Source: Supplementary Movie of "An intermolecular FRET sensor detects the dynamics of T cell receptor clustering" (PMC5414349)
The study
The authors build a single-chain FRET sensor, CliF, in which the yellow-green protein Venus (donor) is fused to the red protein mCherry (acceptor), meant to report how closely neighbouring membrane proteins are packed in live cells. They test it on a light-controlled protein, then use it on T cell receptors.

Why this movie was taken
It belongs to the light-controlled test. Transfected COS-7 cells express CY2PHR-CliF: a membrane anchor (Lck10), the cytoplasmic part of CD3ζ, CliF, and the light-sensitive domain of the plant photoreceptor cryptochrome 2. The cell is irradiated with 488 nm light according to the caption (the text gives 514 nm for a similar experiment). Donor is green and acceptor red, merged in one panel, so both together look yellow; more energy transfer would shift the balance towards red. One frame per second, clock printed in the frames, 00:00 to 00:49. No scale is given. The paper does not identify the bright elongated structures.

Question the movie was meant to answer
Does light change how the protein is distributed in the cell, or its green-red balance, and if so how soon and where?

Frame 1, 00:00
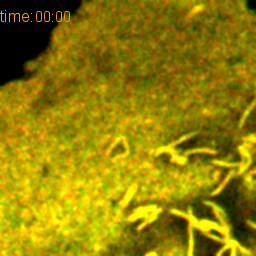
CY2PHR-CliF should sit on the inner face of the COS-7 plasma membrane, held by lipids that cells normally attach to the Lck10 peptide. In other work, blue light excites the flavin in cryptochrome 2's photosensory domain, which then oligomerises within seconds and relaxes over minutes in the dark. The experiment asks whether such packing brings Venus of one chain close enough to mCherry of another to transfer energy, shifting the balance toward the acceptor, and whether the protein also gathers into visible clusters. Since each chain carries both fluorophores, they should travel together.

At the start, the protein is spread through the broad sheet out to the cell margin, with both signals nearly everywhere. The fine donor-acceptor mottling is probably largely detector noise, so it is not evidence of clusters. Curved rods, branches and a small loop already concentrate the protein, so this movie's light did not build them, unless exposure preceded the first frame. Several cross dim regions where the focal plane probably cuts through cytoplasm, suggesting internal membranes such as tubular endosomes or mitochondria; membrane folds or protein assemblies remain possible. The brightest look saturated, so their energy transfer cannot be judged. This frame is the baseline.

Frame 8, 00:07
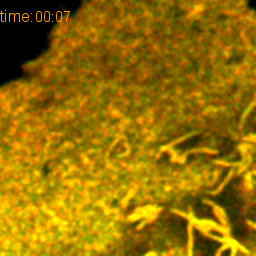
CY2PHR-CliF is probably oligomerising across the whole illuminated membrane. The balance moves toward mCherry from the first second, is clear by 00:04 and is still climbing at 00:07. It shifts across the sheet without an evident front, as expected if light excites cryptochrome everywhere and each molecule need only meet near neighbours. Venus loses about 12 to 18% in the sheet, while mCherry stays within 2% of its start or gains up to 5%. Energy passing from Venus to mCherry on another chain predicts that pairing better than Venus loss alone. Venus bleaching, or a reversible dark state as in related fluorescent proteins (PMC4169462), may still contribute, since a small focus change could lift both signals.

By about 00:04 to 00:05 the protein also looks patchier, with coarser bright grains separated by dimmer membrane. The grains sharpen in Venus and mCherry together, which goes beyond independent detector noise and suggests small clusters gathering locally, with no large-scale movement toward the margin.

The rods and branches largely keep their layout, but the loop and a nearby short rod fade. Donor loss, a slight focus change or protein leaving them could explain this. The thickest rods remain too bright to judge their energy transfer.

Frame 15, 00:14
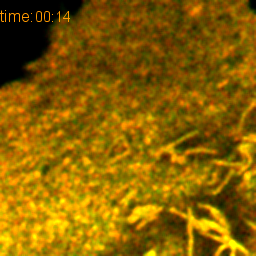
CY2PHR-CliF keeps coarsening in place, more slowly than in the first seconds. Dimmer gaps deepen between the grains, and by about 00:12 some grains near the left margin line up in short oblique rows. Small oligomers probably continue to meet and merge as they diffuse, perhaps confined by cortical actin or membrane folds. In the inner sheet about half of the bright grains are now found in the same place a second later, far more than chance, so many clusters already move slowly; no fusion of two grains is seen directly.

The balance climbs further toward mCherry, though at under half its earlier rate. The sheet also dims at 00:12 and again at 00:14, but Venus and mCherry drop together by roughly 10 to 15%, which energy transfer or Venus bleaching alone would not do. Focus or light intensity fits those drops better, and the balance rises through them.

The rods and branches keep their layout, but the thicker ones lose some Venus and also edge toward mCherry, so the shift is not confined to the grainy sheet. The loop persists but becomes more angular, which would suit a flexible membrane tubule, without identifying it. The cell margin near the small protrusion draws back by about the width of a grain, without any large-scale redistribution of the protein.

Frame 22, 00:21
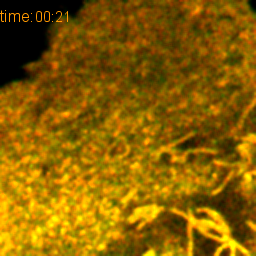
CY2PHR-CliF seems to be nearing a plateau. The sheet stays about as grainy as at 00:14, and the donor-acceptor balance barely moves beyond its frame-to-frame flicker. Most cryptochrome that can find nearby partners has probably already done so. Larger clusters may be too slow to meet, though continued Venus bleaching could mask small changes in energy transfer.

Some grains still change shape and neighbours from second to second, but many keep their places, and a small dim spot among them stays put. The spot therefore marks a lasting gap in the protein, perhaps where an organelle or adhesion lies against the membrane. The oblique rows flicker in single frames, yet the rows and the dim bands between them hold their position over these seconds. That is compatible with a cortical actin bundle or a membrane fold ordering the clusters, though neither is labelled.

The elongated structures keep their layout but flex: the angular loop becomes rounder, and the strands of the large branched bundle enclose a clearer gap. Round dim pockets also stand out beside the smaller branch, possibly vesicles that exclude the protein. This suits flexible membrane tubules better than rigid protein rods, without identifying them.

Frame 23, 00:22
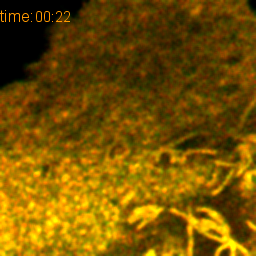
CY2PHR-CliF probably did not redistribute in this second, although the outer sheet suddenly dims by almost 30% while the inner sheet stays bright. The dividing line runs straight across the cell, ignoring its margin and membrane features, and Venus and mCherry fall together, leaving their balance unchanged. Membrane diffusion or cluster break-up should not produce such a border within a second, and energy transfer should not dim both. A brief loss of light or detected signal partway through a line scan fits best, because the grains in the dimmed sheet largely keep their pattern and contrast; a focus change could add to it. This step says nothing about oligomerisation.

A faint thin strand appears near the upper margin and the rod above the dim pockets continues as a thin curve, so a small focus shift or movement may accompany the dimming. One of the two pockets has almost vanished, so calling it a vesicle is less secure.

Below the line, the grains remain strongly bright, and the small dim gap persists. The clustered state there seems intact, consistent with the plateau.

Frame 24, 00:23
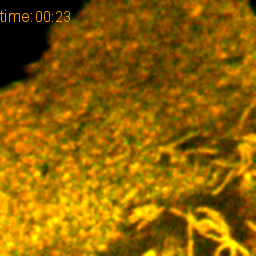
CY2PHR-CliF probably kept its clustered arrangement through the dimming at 00:22. The outer sheet regains its earlier brightness within a second, in Venus and mCherry together, and the straight border disappears, leaving only the sheet's usual gradual dimming toward the margin. Membrane diffusion could hardly refill so broad an area that fast, so this complete recovery strengthens the case for a brief interruption of light or signal. The bright grains near the margin lie where they lay during the dip, so the clusters did not disperse.

The outer sheet is still tilted toward mCherry, with no clear new step in the balance, as expected near a plateau.

The faint strand near the upper margin and much of the thin curve beyond the rod are lost again, which fits membrane that briefly came into the focal plane. The loop is now reduced to short fragments. It may have left focus, opened or moved; one frame cannot say which. The branched bundle and the small dim gap stay in place.

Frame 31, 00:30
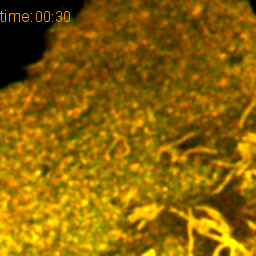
CY2PHR-CliF remains clustered, but its balance no longer drifts toward mCherry. Across the inner sheet it flickers, then by 00:29 to 00:30 tips modestly back toward Venus, while the outer sheet changes less. From 00:24 to 00:30 the inner sheet loses about 7% of its mCherry signal but only 2 to 4% of its Venus. Venus bleaching alone cannot explain this. mCherry loss or looser packing, together with a focus change that dims both, could. Since grains remain distinct, wholesale cluster break-up is unlikely.

The grain pattern is now largely kept from one second to the next, although individual grains still flicker or shift. Several bright ones hold their places throughout, including one touching the lasting dim gap and another a little farther from it. Most clusters are therefore probably slow to diffuse or anchored, whether by their size or by attachment to the cortex.

The loop reappears at 00:24 in its old place and persists, so it had most likely slipped out of focus at 00:23. The smaller branch now arches around its dim pocket, which suits a flexible membrane bordering an excluded compartment, without identifying either.

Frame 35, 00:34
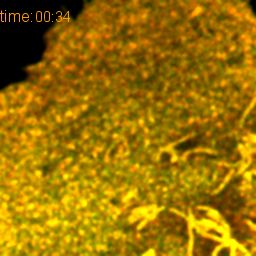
CY2PHR-CliF stays clustered, but its balance continues back toward Venus rather than holding steady. From 00:30 to 00:34 the return is clear in the inner sheet and slight in the outer sheet, which remains more tilted toward mCherry. In the inner sheet Venus gains about 6% while mCherry hardly changes. The grains stay about as distinct, so clusters are not dissolving. Their packing may loosen internally or mCherry may bleach and stop accepting energy, while continued light should keep re-exciting any cryptochrome that relaxes.

Over the same seconds the outer sheet brightens by almost a fifth, in both fluorophores, and the dim areas between the large bundles brighten too. Protein arriving there is possible, but a slow focal shift is likelier and could also tip the balance if the two fluorophores focus slightly differently.

Most of the grain pattern persists from second to second, and the bright grain beside the lasting dim gap and another deeper in the sheet keep their places. This supports slow or anchored clusters. A second dim gap, near the short thick bundle, also persists, so the protein is excluded at more than one fixed site.

The loop bends into a wavier outline at 00:32, then becomes fainter and less closed by 00:34, consistent with a flexible tubule moving slightly through focus. The larger bundles keep their layout.

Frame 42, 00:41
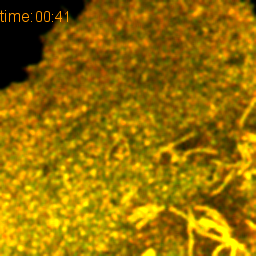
CY2PHR-CliF stays clustered from 00:34 to 00:41, and the return of its balance toward Venus nearly pauses. The sheet becomes no grainier and the balance mostly flickers around its 00:34 value, with the outer sheet still tilted toward mCherry. Continued light probably maintains the oligomers, since the grains keep their contrast and most of their pattern throughout.

Near the left margin, an oblique row of grains and the dim band beside it keep their place, fading only briefly. This persistence suits a cortical actin bundle or membrane fold, though neither is labelled. The grain touching the lasting dim gap and a bright neighbour slightly farther away both remain in position up to 00:41, which again favours slow or anchored clusters.

The loop sharpens into a triangle by 00:35, fades around 00:40 and returns, while the arch around the dim pocket varies in clarity. Both suit flexible membrane shifting through focus. The dim areas between the large bundles stay brighter than early in the movie, which may be focus rather than protein arriving.

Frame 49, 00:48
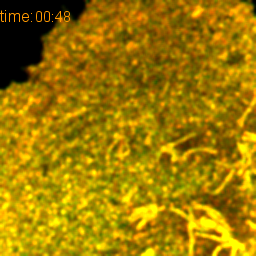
CY2PHR-CliF remains clustered, with no sign of moving toward or away from the cell margin. Its balance resumes its slow return toward Venus: the inner sheet edges that way from about 00:42, and at 00:47 and 00:48 the outer sheet clearly joins in. In the inner sheet Venus rises slightly as mCherry falls by about 3%, the opposite of the first seconds. Looser packing within the oligomers or mCherry bleaching would each do this. In the outer sheet both signals rise, so focus probably contributes there, and falling energy transfer is not proven.

Most of the grain pattern still survives from second to second. The bright grain a little way from the small dim gap stays in place, but the one touching the gap weakens from 00:44, so it may be less firmly anchored or its protein may be leaving. The gap itself persists, and another near the outer margin stands out more clearly.

The oblique row near the left margin looks more like a continuous thin line by 00:48. It may therefore be a membrane fold or tubule rather than separate clusters lined up along actin. The loop's strands shift slightly. The larger bundles keep their layout but grow brighter, as do the dim areas between them, so the structures present before clustering largely outlast it.

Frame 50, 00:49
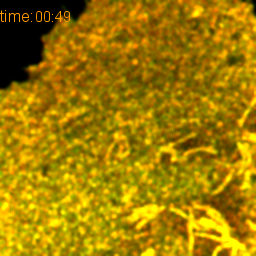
CY2PHR-CliF ends the movie still clustered, with its balance about as close to Venus as at 00:48. One more second adds no further step, but it does not undo the slow return that began after 00:26. That return spans the sheet and has lasted over twenty seconds, so it is more than flicker. Internal loosening of the oligomers remains possible, as do mCherry bleaching and focus.

The bright grain a little way from the lasting dim gap holds its place again, as does one in the outer sheet, and most of the grain pattern is kept. The oblique row is broader and beaded again, so its line-like look at 00:48 was weak evidence for a fold or tubule. The loop's strands and the arch around the dim pocket sharpen without moving far, probably through focus.

Overall, light was followed within about four seconds by a sheet-wide shift toward mCherry and by local coarsening, without large-scale redistribution. Rapid oligomerisation explains both, and early Venus loss with steady or rising mCherry favours energy transfer over Venus bleaching alone. Without a dark or non-oligomerising control, that remains an inference.

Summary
CY2PHR-CliF is anchored to the membrane by lipids on Lck10. In other work, blue light makes cryptochrome 2 oligomerise, which here should bring Venus of one chain near mCherry of another. At 00:00 the protein already covers the sheet and fills rods, branches and a loop. The balance shifts toward mCherry from the first second, clearly by 00:04, half complete by about 00:05, across the sheet without a visible front. Venus falls by 12 to 18% by 00:07 while mCherry holds or rises slightly. From about 00:04 to 00:05 the protein gathers into grains; most coarsening is done by about 00:14, with a slower rise to about 00:30. As they form, grains increasingly keep their places: late in the movie about two thirds of bright grains in the inner sheet are found in place a second later. Clusters therefore probably form locally and then diffuse slowly or are anchored. The outer-sheet dip at 00:22 recovers fully by 00:23 and looks like a brief loss of light or signal.

The balance is furthest toward mCherry at about 00:18 to 00:26, then returns toward Venus in two phases, from about 00:27 to 00:34 and again after about 00:42, while grains persist. The elongated structures flex but largely keep their layout.

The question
The movie answers this partly. Light is followed by a donor-to-acceptor shift, clear by 00:04 and sheet-wide. Local coarsening accompanies it from about 00:04 to 00:05, without large-scale movement toward or away from the margin, although the margin itself draws back by about a grain's width, mostly between 00:09 and 00:23. By the end about a third of the shift has reversed in the outer sheet and more than half in the inner sheet. Rapid oligomerisation with energy transfer fits the onset, when Venus falls without mCherry falling equally. Permanent Venus bleaching alone cannot explain the reversal, though bleaching and focus may contribute. There is no dark or non-oligomerising control, so the movie does not prove energy transfer or that light caused the clustering.

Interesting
1. The balance returns partway toward Venus while grains persist (about 00:27 to 00:49). Clusters might loosen internally, mCherry might bleach and release Venus from quenching, or the focal plane might drift, since the outer sheet and the dim areas between bundles brighten in both fluorophores. Recovery of Venus from a reversible dark state is less likely under unchanged light, which should hold that state at equilibrium (PMC4169462). I am confident of the return, unsure of its cause. Donor lifetime imaging, acceptor bleaching and an oligomerisation-dead cryptochrome would separate these.

2. Protein-rich rods and a loop exist at 00:00 and change shape while largely keeping their layout. They could be tubular endosomes, mitochondria or membrane folds. Flexing is moderately certain, identity unknown. Membrane dye, organelle markers and electron microscopy of the same cell would help, as would an anchor-only construct.

3. A small dim gap stays put throughout, and the grain pattern becomes steadily more fixed, with oblique rows that hold their place near the left margin. Adhesions or organelles may exclude the protein, and cortical actin or membrane folds may hold large clusters. The gap and the slowing are certain, these causes are guesses. Paxillin and actin markers, actin disruption and single-particle tracking would test them.

